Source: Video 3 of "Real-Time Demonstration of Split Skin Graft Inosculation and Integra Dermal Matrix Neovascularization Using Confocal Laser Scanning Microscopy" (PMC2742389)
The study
The authors use a noninvasive reflectance confocal laser microscope (VivaScope 1500) to look for blood flow in living human tissue. They examine a split skin graft, the dermal matrix Integra, and normal skin. The paper says all observations were made in one 38-year-old man with major burns.

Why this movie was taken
It is the normal-skin recording, for comparison with the graft and Integra. No dye or label is used: a near-infrared laser (830 nm) is reflected by the tissue, and structures with a high refractive index compared with their surroundings appear bright in greyscale. Each image is a horizontal optical section, parallel to the skin surface. The focus is moved vertically during filming; the banner gives relative depth (154.68 µm in the first frame, 179.63 µm in the last), laser power and stage position. The paper gives a field of view of 500 × 500 µm and video at 15 to 25 frames per second; the exact scale and frame interval of this file are not stated, nor is the body site.

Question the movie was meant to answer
What does blood cell movement, if visible, look like in the vessels of normal skin, and at which depths?

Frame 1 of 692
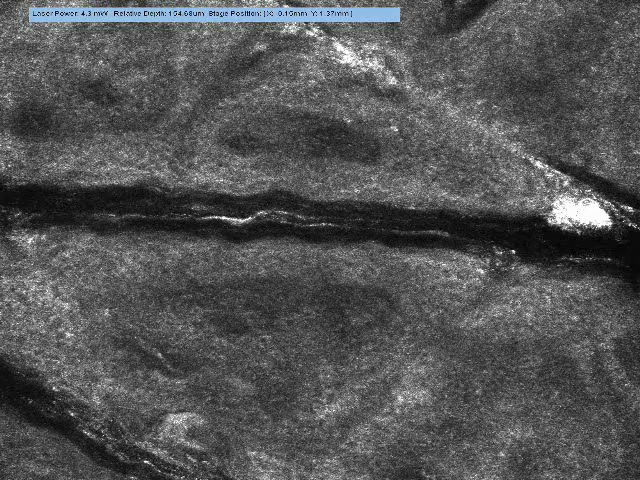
This is living human skin, seen in a plane parallel to its surface. An avascular epidermis of keratinocytes lies over a collagen-rich dermis. In normal skin, arterioles of the superficial plexus feed capillary loops that rise into the dermal papillae, bring oxygen and nutrients up to the epidermis, and drain into venules. Flow can be detected without dye because blood cells scatter light differently from plasma, so passing cells should flicker or streak inside a dark lumen while the surrounding tissue holds still. The recording will test whether that happens here, and at which depths.

For now the section shows mainly the skin's architecture. Broad dark clefts, most likely the normal surface furrows, divide the tissue into plateaus. The thin reflective lines and the bright clump along them are probably keratin or shed corneocytes, so these clefts should not be mistaken for large vessels. Within the plateaus the tissue is finely grainy, with no clear cell outlines or collagen bundles, so its layer is uncertain, and the banner depth is only relative. Several darker, blurred patches could be papillae or vessels near the focal plane; one, in the plateau below the central furrow, contains a thin bright streak and is a candidate capillary. A single frame cannot show whether anything is flowing.

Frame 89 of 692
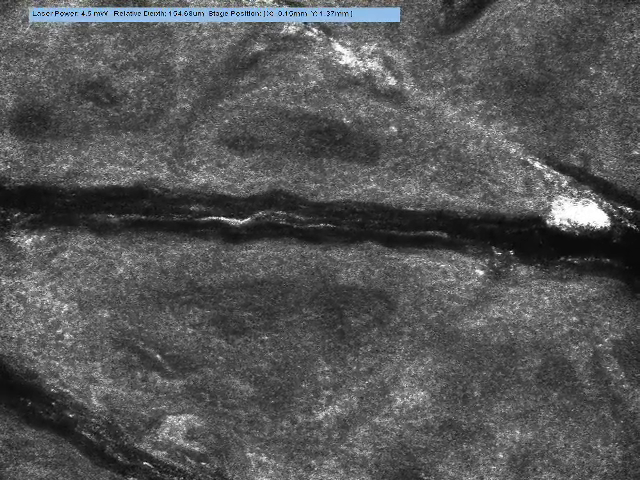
The skin shows no recognisable blood flow over this interval. The plateaus, furrows and darker patches keep their shape and place, so the tissue is steady and still at the same relative depth. That stability is useful, because blood cells passing through would stand out as a local, changing pattern.

The thin streak in the plateau below the central furrow stays the same length and in the same position throughout. Red cells in healthy nailfold capillaries average about 0.3 mm/s [PMC5956308], so a cell in transit should not linger here. The streak is more likely a fixed reflector, perhaps keratin in a minor crease, which weakens my earlier suggestion of a capillary. A vessel wall or a stalled cell remains possible.

Two pinpoint reflectors do change strength. One sits at the furrow's edge and varies repeatedly; the other brightens early inside a small dark patch in the plateau above the central furrow, then wavers. Neither travels and each varies by a similar amount, so both fit fixed reflectors drifting slightly through focus, not flow. Perfused vessels may lie deeper than this plane.

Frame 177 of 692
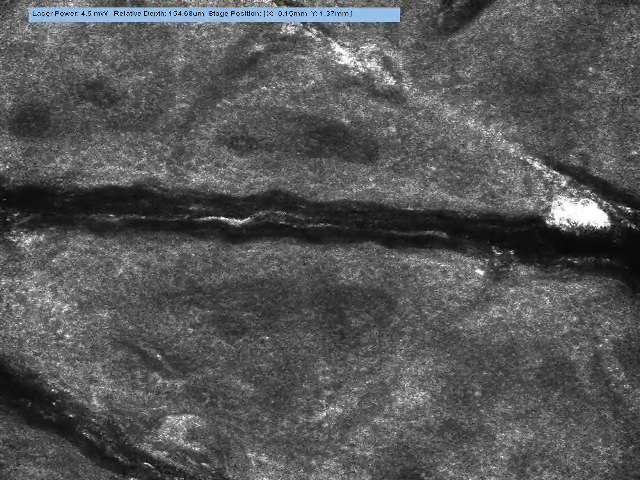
The skin again shows no recognisable blood flow, and at the same relative depth its plateaus, furrows and reflective keratin-like material stay in place. The thin streak below the central furrow also persists, which further favours a fixed structure over a cell in transit. Each distinct image is held for about three frames of the file, so this stretch contains only about 28 separate views: roughly 1 to 2 s if the stated 15 to 25 per second refers to those views, longer if the scanner was slower. That is probably at least one heartbeat, and long enough for a typical capillary red cell to cross much of the field.

The pinpoint reflectors at the furrow's edge and inside the small dark patch above the central furrow keep varying in strength, but both stay put. The larger dark patches in that plateau could be the tops of dermal papillae, yet no cells move through them. The plane probably still lies mostly in avascular epidermis, above the capillary loops.

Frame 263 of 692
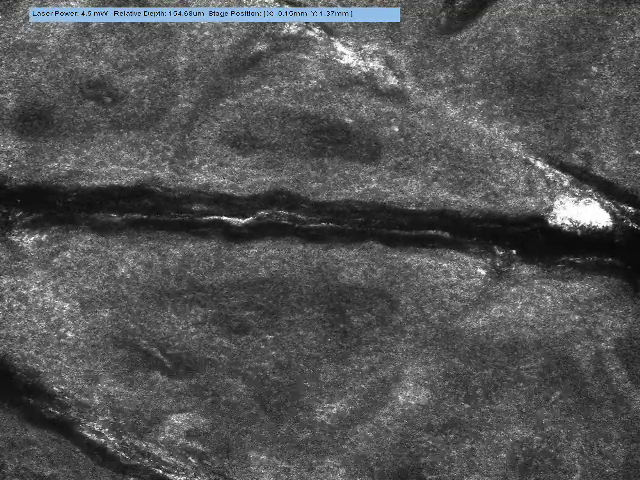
The skin still shows no recognisable blood flow, but near the end of this interval the section begins to pass through slightly different tissue. For most of the stretch everything holds still. Then, by the last frame, the reflective patch beside the lower furrow fades, that furrow's upper edge fills with bright, probably keratin-rich material, and the dark zone around the thin streak becomes clearer and broader. Because these changes appear together at separate places, they fit a small shift of tissue relative to focus better than a change in any vessel, although the banner depth is unchanged.

The streak itself stays in place, so it is not a cell in transit. Its dark surround could be a minor crease holding keratin, like the central furrow in miniature, or a papilla or vessel coming into the plane, so the capillary possibility stays open. The dark patches above the central furrow show no moving cells. If focus is starting to descend, papillary capillaries may appear next.

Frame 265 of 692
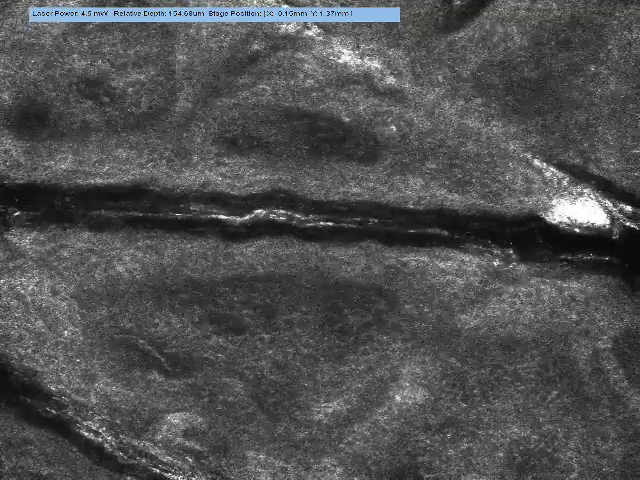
The skin continues to shift relative to the focal plane, and still no vessel shows flow. Between one image and the next, the keratin-like clump moves slightly along the central furrow, the reflective specks on the opposite edge rearrange, and the dark patches above that furrow become better defined. Such widespread, simultaneous change fits tissue motion or refocusing rather than blood moving through one vessel. The banner depth has not changed, so a small tissue movement or a lagging readout could explain it, and the direction of the shift is uncertain.

The thin streak below the furrow now appears as a longer, curved line bordered by dark tissue. Its extension is probably more of a fixed structure entering focus, not a cell advancing; a keratin-lined crease or a vessel wall both remain possible. The sharper dark patches could be papillae, but they contain no recognisable passing cells.

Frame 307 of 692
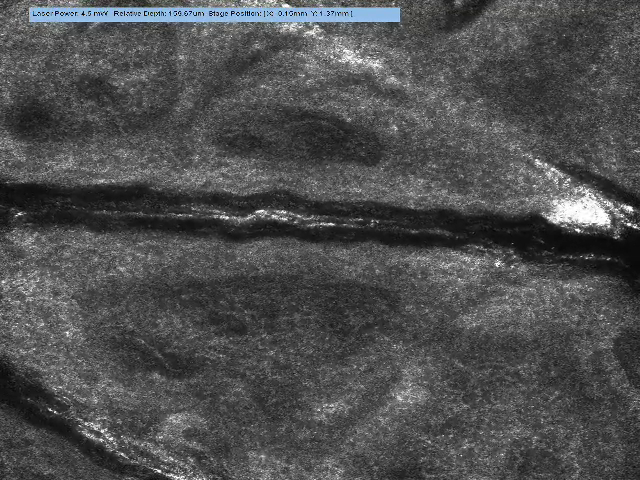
The skin itself changes little here; the depth reading catches up with the shift that came just before, and still no vessel shows recognisable flow. The banner rises by about 5 µm to 159.67 µm within a few images of that shift, then stays there, which supports the earlier suspicion that focus had stepped down and that the readout lags. A 5 µm step is about the vertical resolution reported for this microscope, 3 to 5 µm [PMC7766602], and less than one living keratinocyte, so a modest response is expected.

The dark patch above the central furrow keeps its sharper outline and shows a faint curved line inside it, and a dark area at the far edge of the lower plateau stands out against a paler rim. These could be papillae rimmed by basal keratinocytes, whose melanin reflects strongly, but dips between epidermal layers would look similar. Neither contains cells that change position.

The thin streak below the furrow stays in place and becomes fainter by the end. That fits a fixed reflector near the edge of focus, such as keratin in a crease, although a vessel wall is not excluded.

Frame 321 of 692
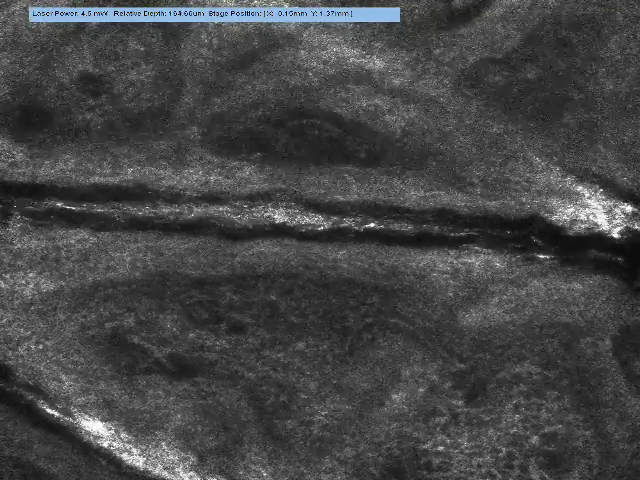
The focal plane drops quickly through two steps and enters living epidermis, still without visible blood flow. The tissue changes abruptly near the start of this interval and again before its end. The banner has registered only one step so far (164.66 µm); because it lagged before, the section itself is probably about 10 µm deeper than at the start. Toward the far end of the lower plateau, the grain resolves into a fine reflective mesh around small dark spots. This resembles the honeycomb that keratinocytes make when dark nuclei sit within brighter cytoplasm and borders, the usual landmark for the top of living epidermis in this kind of imaging [PMC4835045]. Within it, a paler rim already surrounds a darker core several cells wide.

The dark interiors of the plateaus also broaden, while paler rims remain along the furrows. That fits a flat section through domed skin: the centre of each dome reaches deeper epidermis first, while its edges still cut stratum corneum. Papillae would widen with depth too.

The thin streak below the central furrow breaks up in place as its dark surround grows, and the curved line above the furrow stays put. Both behave as fixed structures, not travelling blood cells.

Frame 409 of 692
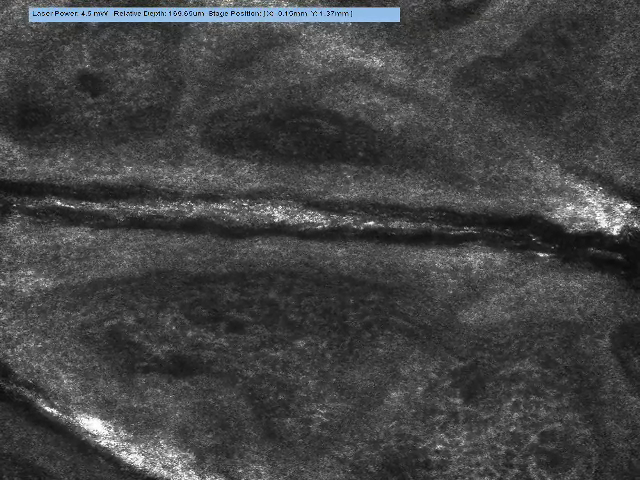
The focal plane now rests in living epidermis, and the skin barely changes; the banner reaches 169.65 µm within a few images, catching up with the last step. The mesh at the far end of the lower plateau persists as dark spots with reflective borders. If the field is about 500 µm wide, the spots are roughly 10 µm across, a plausible size for small, deep keratinocytes, which strengthens the honeycomb reading.

The paler ring around the darker core holds its place within the mesh. Basal keratinocytes around a papilla would produce such a ring, because their melanin reflects strongly, so papillae are plausible at this spot. A chance arrangement of keratinocytes is also possible, and no cells are seen passing through the core.

A second site deserves watching. In the plateau above the central furrow, a faint beaded line now runs outward from the small, round dark spot, and the brightness along it varies from image to image a little more than in the surrounding epidermis. A capillary carrying cells just at the edge of focus could do this, but the contrast is too low to follow any bead.

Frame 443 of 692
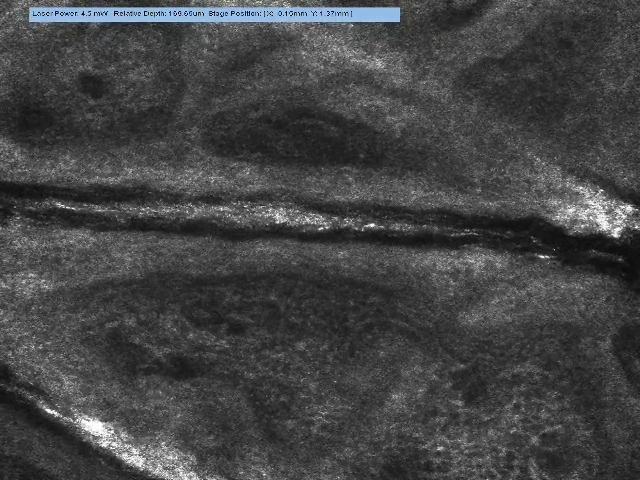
The skin holds still at the same relative depth (169.65 µm), and no blood cell can be followed. This stretch contains only about 11 distinct images, or roughly 0.4 to 0.7 s at 15 to 25 images per second, so it may be shorter than one heartbeat and could miss slow or intermittent flow. The dark core within the keratinocyte mesh, my candidate papilla tip, stays in place without bright cells travelling through it. If it is a papilla, the plane may cut its tip above the capillary loop.

The faint beaded line beside the small dark spot above the central furrow also remains, with small changes in brightness and no bead that can be followed. The pale ring around the candidate papilla core is less distinct by the end, as is the fine curved line in the neighbouring dark patch. These small losses of contrast at separate sites fit slight tissue movement through focus or ordinary speckle better than a change in a vessel. A chance arrangement of keratinocytes remains possible for the ring.

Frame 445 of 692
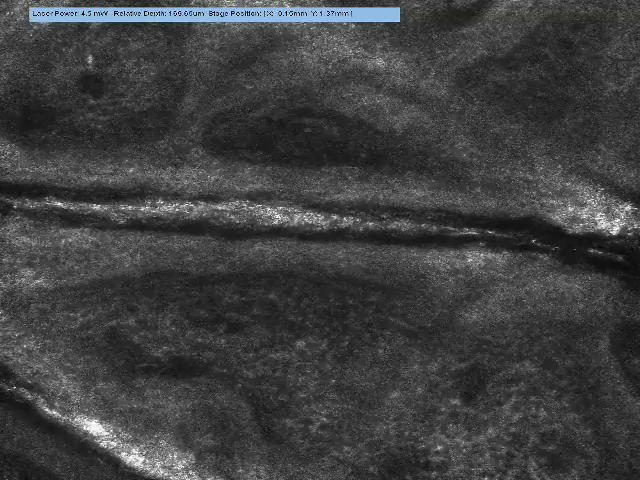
The focal plane probably drops another small step here, cutting more living epidermis and bringing a possible vessel into better focus. The change is abrupt, complete between one image and the next, and appears at separate sites together. The keratin in the central furrow becomes more continuous, the reflective patches on both furrow edges dim, and the keratinocyte-like mesh spreads from the far end of the lower plateau toward its middle. The banner still reads 169.65 µm, but equally sudden shifts preceded its earlier increases, so the readout probably lags; a small tissue movement is the alternative.

In the plateau above the central furrow, a short, bright streak appears beside the small, round dark spot, on the course of the faint beaded line already there. Its sudden brightness could be a fixed reflector reaching focus with the shift, or a blood cell in a capillary segment that the plane now cuts more squarely; two moments cannot separate these. The candidate papilla core stays in place, with no recognisable moving cells.

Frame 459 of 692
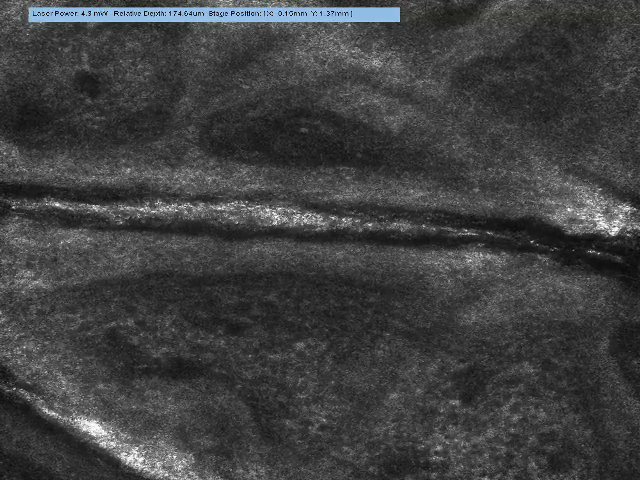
The skin stays still while the banner catches up to 174.64 µm, and one short line beside the small, round dark spot above the central furrow begins to flicker on its own. The new reading appears a few images after the tissue shifted, which again fits a lagging readout. The keratinocyte-like mesh, the candidate papilla core and the furrow keratin change little.

The bright streak fades within an image or two; in the next view what remains of it lies farther from the dark spot, then it nearly vanishes and a fainter brightness returns near the dark spot. A blood cell carried along a short capillary segment, followed by a gap and another cell, would give this sequence. With only about five distinct images, a fixed reflector moved slightly through focus cannot be excluded, but the surrounding epidermis does not fluctuate with it. The dark spot persists and may be a papilla tip, so this site is now a better place to look for flow than the papilla core.

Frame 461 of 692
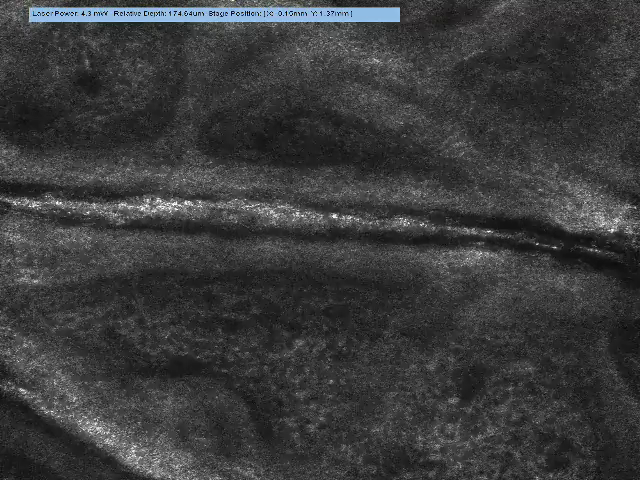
The focal plane probably takes another small step deeper, bringing more living epidermis into the section but no visible blood flow. The shift is complete within one frame and affects separate sites together: keratin along the lower furrow's edge dims, the reflective patch beside the far end of the central furrow fades, and a small reflector in the dark patch above that furrow disappears. The banner still reads 174.64 µm, but the same lag preceded its earlier increases.

In the lower plateau, the keratinocyte-like mesh now extends further toward the near end and borders a darker, more compact patch where the old thin streak lay. That patch could be a papilla tip or the bottom of a minor crease. The candidate papilla core stays in place. Above the central furrow, the small dark spot loses its round outline while the streak beside it remains faint. Because both sit within a field-wide shift, this says nothing new about flow.

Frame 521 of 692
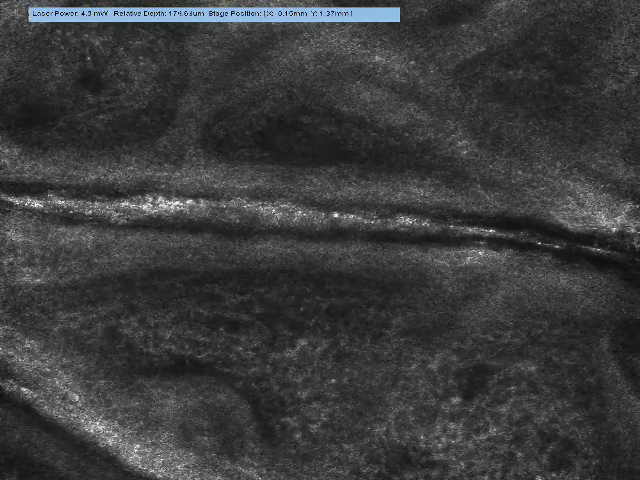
Blood cells are probably passing through a short capillary segment beside the small dark spot above the central furrow, while the rest of the skin holds almost still. The banner reaches 179.63 µm early on, after the tissue had already shifted. Living keratinocytes still form the mesh across the lower plateau, and the candidate papilla core within it stays put without recognisable passing cells.

Along the short line, a bright spot appears in about four separate bursts over some 20 distinct images (roughly 0.8 to 1.3 s at 15 to 25 images per second), with near-complete gaps between them. No other part of the epidermis varies nearly as much, and the line does not brighten and fade with the field, so a focus drift explains this poorly. The brightness also tends to appear near the dark spot first and a little farther along the line one image later, as expected if cells move away from the spot. Intermittent passage of single cells or small groups through a papillary capillary would produce this. The identity of the cells is not shown, and a sweat duct with moving contents remains a less likely alternative.

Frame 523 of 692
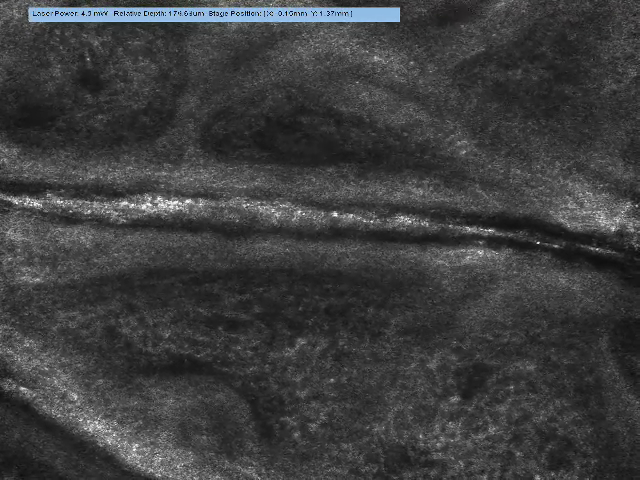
The skin does not visibly change its focal plane here; the whole section brightens slightly and evenly, which fits a small rise in laser power rather than a tissue response. The dark patch above the central furrow and the borders of the furrow keratin look better defined, but every structure keeps its place, so neither a focus step nor blood moving through one vessel is needed to explain the change.

The keratinocyte mesh and candidate papilla core stay where they were. The short line beside the small dark spot is still present, with a small bright point on it. Two moments cannot add to the evidence for passing cells, but the stillness of the surrounding tissue makes it less likely that the earlier flicker there came from large focus changes.

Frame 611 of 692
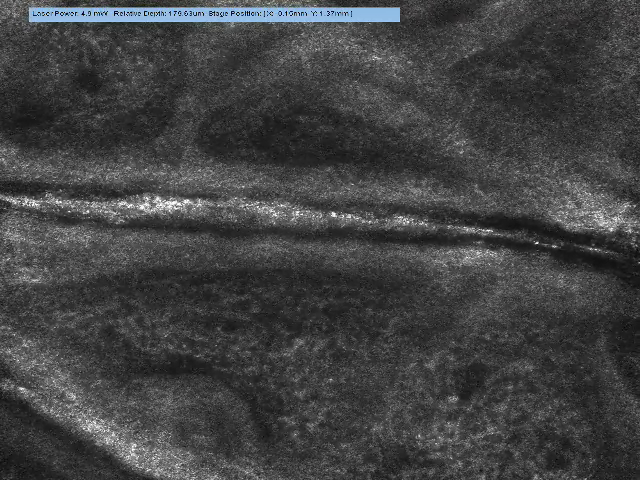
Bright cells probably continue to pass along the short line beside the small dark spot, and here one can be followed. The skin holds almost still at 179.63 µm over about 29 distinct images (roughly 1.2 to 2 s at 15 to 25 images per second). During this time the line flashes three times and is otherwise faint.

In the clearest pass, midway through the stretch, a bright spot near the dark spot shifts outward along the line in each of the next two images, moving about 9 µm in all if the field is 500 µm wide, and then disappears. Across the stretch, brightness farther out follows brightness near the dark spot by one image, so movement away from the spot is the rule. At the stated rate this is roughly 0.07 to 0.12 mm/s within the plane, slower than the 0.3 mm/s average in healthy nailfold capillaries [PMC5956308]; a slower scan rate would lower it, while a vessel tilted out of the plane would hide part of the true speed. Single cells in a narrow papillary capillary, with plasma gaps between them, fit best.

The candidate papilla core stays put without recognisable passing cells. Small softening of its outline by the end is shared with the surrounding mesh and suggests slight tissue movement.

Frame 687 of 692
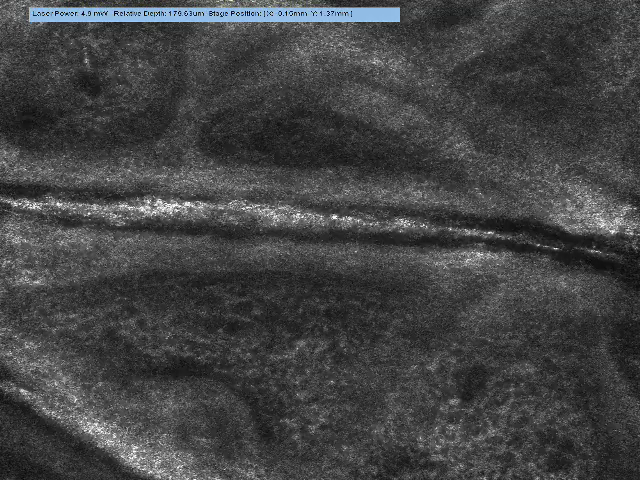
The short line beside the small dark spot now carries its brightest flashes, while the skin around it stays essentially still at 179.63 µm. Over about 23 distinct images (roughly 0.9 to 1.6 s at 15 to 25 images per second), the line lights up in four bursts, falls almost to the level of the surrounding epidermis between them, and ends as a distinct beaded line. If the field is about 500 µm wide, the line is some 17 to 20 µm long, enough for a few blood cells in a short capillary segment beside what may be a papilla tip.

The bursts last one to three images, and direction cannot be read as clearly here as before: some spots stay at one place until they fade. Cells crossing the plane at an angle would do that. Passing blood cells remain the best explanation, because fixed reflectors elsewhere in the same section hold their brightness.

The candidate papilla core holds its place without passing cells, and it and the keratinocyte mesh look crisp again, so their earlier softening was temporary. Most of the section still shows avascular epidermis, probably because it lies above most capillary loops.

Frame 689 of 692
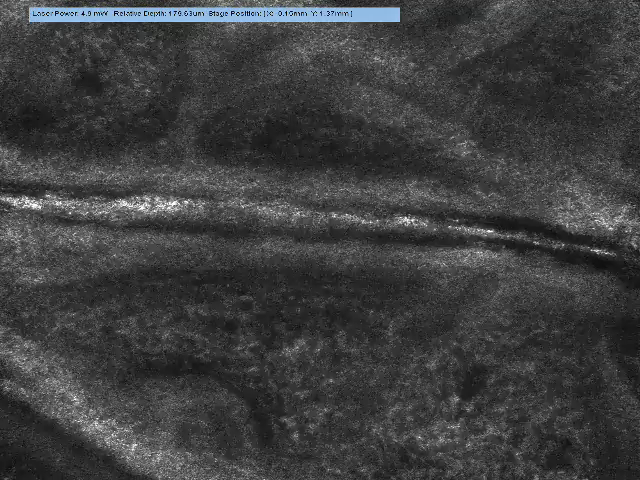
The focal plane probably takes one more step deeper, and the section changes everywhere at once. The change is complete between one image and the next: the furrow keratin rearranges, the lower furrow's reflective edge becomes more diffuse, and the dark curved band in the lower plateau stands out more clearly. The whole section also dims slightly, as in the two preceding focus steps. The banner stays at 179.63 µm, but it has lagged every step so far, so this does not argue against one; tissue movement remains possible.

The beaded streak above the central furrow disappears in this shift, while the dark spot beside it remains. The streak has blinked out between bursts before with no shift at all, so its absence in one image could be a gap between blood cells as easily as a capillary segment leaving the plane. It does not argue for a fixed reflector. The candidate papilla core looks darker and more irregular in outline, but contains no recognisable passing cells.

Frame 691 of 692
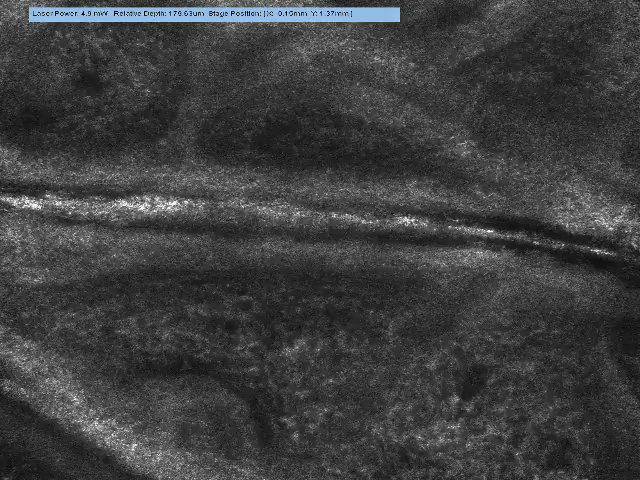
These last two frames add no new view of the skin: they appear to hold the same image, with only small differences in grain. The stillness of the furrow keratin, the keratinocyte mesh and the dark curved band therefore says nothing about whether the tissue has settled, and the missing streak above the central furrow cannot be told from a gap between blood cells.

Over the recording, the 25 µm descent passes from furrowed, keratin-rich surface into living epidermis. Only one small site, beside the dark spot above the central furrow, shows bright spots that come and go and, in the clearest passes, travel; it is probably a capillary segment near a papilla tip. The rest of the section shows no flow, which fits a plane lying mostly above the capillary loops.

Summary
Living skin keeps a bloodless epidermis over a vascular dermis, where capillary loops rise into papillae to supply the keratinocytes. The movie focuses down 25 µm in steps of about 5 µm, so most changes come from depth. Each distinct image is held for about three file frames, giving some 218 views, or about 9 to 15 s at 15 to 25 images per second and longer if the scanner was slower.

Until about frame 259, the section shows furrows holding reflective, probably keratin-rich material and finely grainy plateaus, with no recognisable flow. The tissue then steps at 263–265, 307–309, 315–321, 443–445 and 459–461; the banner follows each step a few images later, reaching 159.67, 164.66, 169.65, 174.64 and 179.63 µm. A mesh of probable keratinocytes emerges in the lower plateau by 317–321, around a dark core that may be a papilla tip, and spreads with the later steps. The slight change at 521–523 is an even brightening, not a step. A faint beaded line beside a small dark spot above the central furrow is present from 321. From 445 it flickers strongly and locally, and in the clearest passes bright spots travel along it. Another step is likely at 687–689.

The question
The movie answers the question in part, at one site. Blood cell movement, if that is what it is, looks like bright spots appearing intermittently on a line about 17 to 20 µm long, with near-complete gaps between bursts. It is strong only in the last 5 to 10 µm of the descent, at planes read as 174.64 and 179.63 µm, and only hinted at one step above. The spot's brightness varies about five times more than that of any of some 600 other reflective points in the section, and does so while focus is constant. From 461 to 687, brightness farther from the dark spot follows brightness near it by about one image, and at 565–571 a single spot moves about 9 µm over two image intervals (about 0.07 to 0.12 mm/s at the stated rate, less if slower). This favours cells in single file in a papillary capillary over a fixed reflector. The cell type, the vessel wall and the absolute depth are not shown. No flow is seen elsewhere.

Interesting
1. The line and its dark spot (321–687) are probably a capillary segment beside a papilla tip; in light skin a papilla can appear as a dark, featureless patch among keratinocytes [PMC4835045]. A sweat duct with moving contents is the main alternative, since a dark spot lies near here from the start. Confidence is moderate for moving cells, lower for the exact structure. A faster recording at fixed depth and a downward stack would show whether the spot leads to a papilla or a gland; brief cuff occlusion should stop a blood-cell flicker.

2. Keratinocyte mesh appears clearly in the lower plateau, while paler, featureless tissue persists along the furrows (321–691). Domed skin would do this, or stratum corneum thickness may differ between plateau and furrow. Confidence is moderate for the pattern, low for thickness. Vertical reconstruction or optical coherence tomography would separate them.

3. Reflective material in the central furrow changes from thin lines (1) to a broad band (445, 691) as the dark cleft narrows. The plane may be reaching cornified cells lining the furrow floor, or retained debris. Confidence is moderate. Imaging before and after gentle tape stripping would test this.

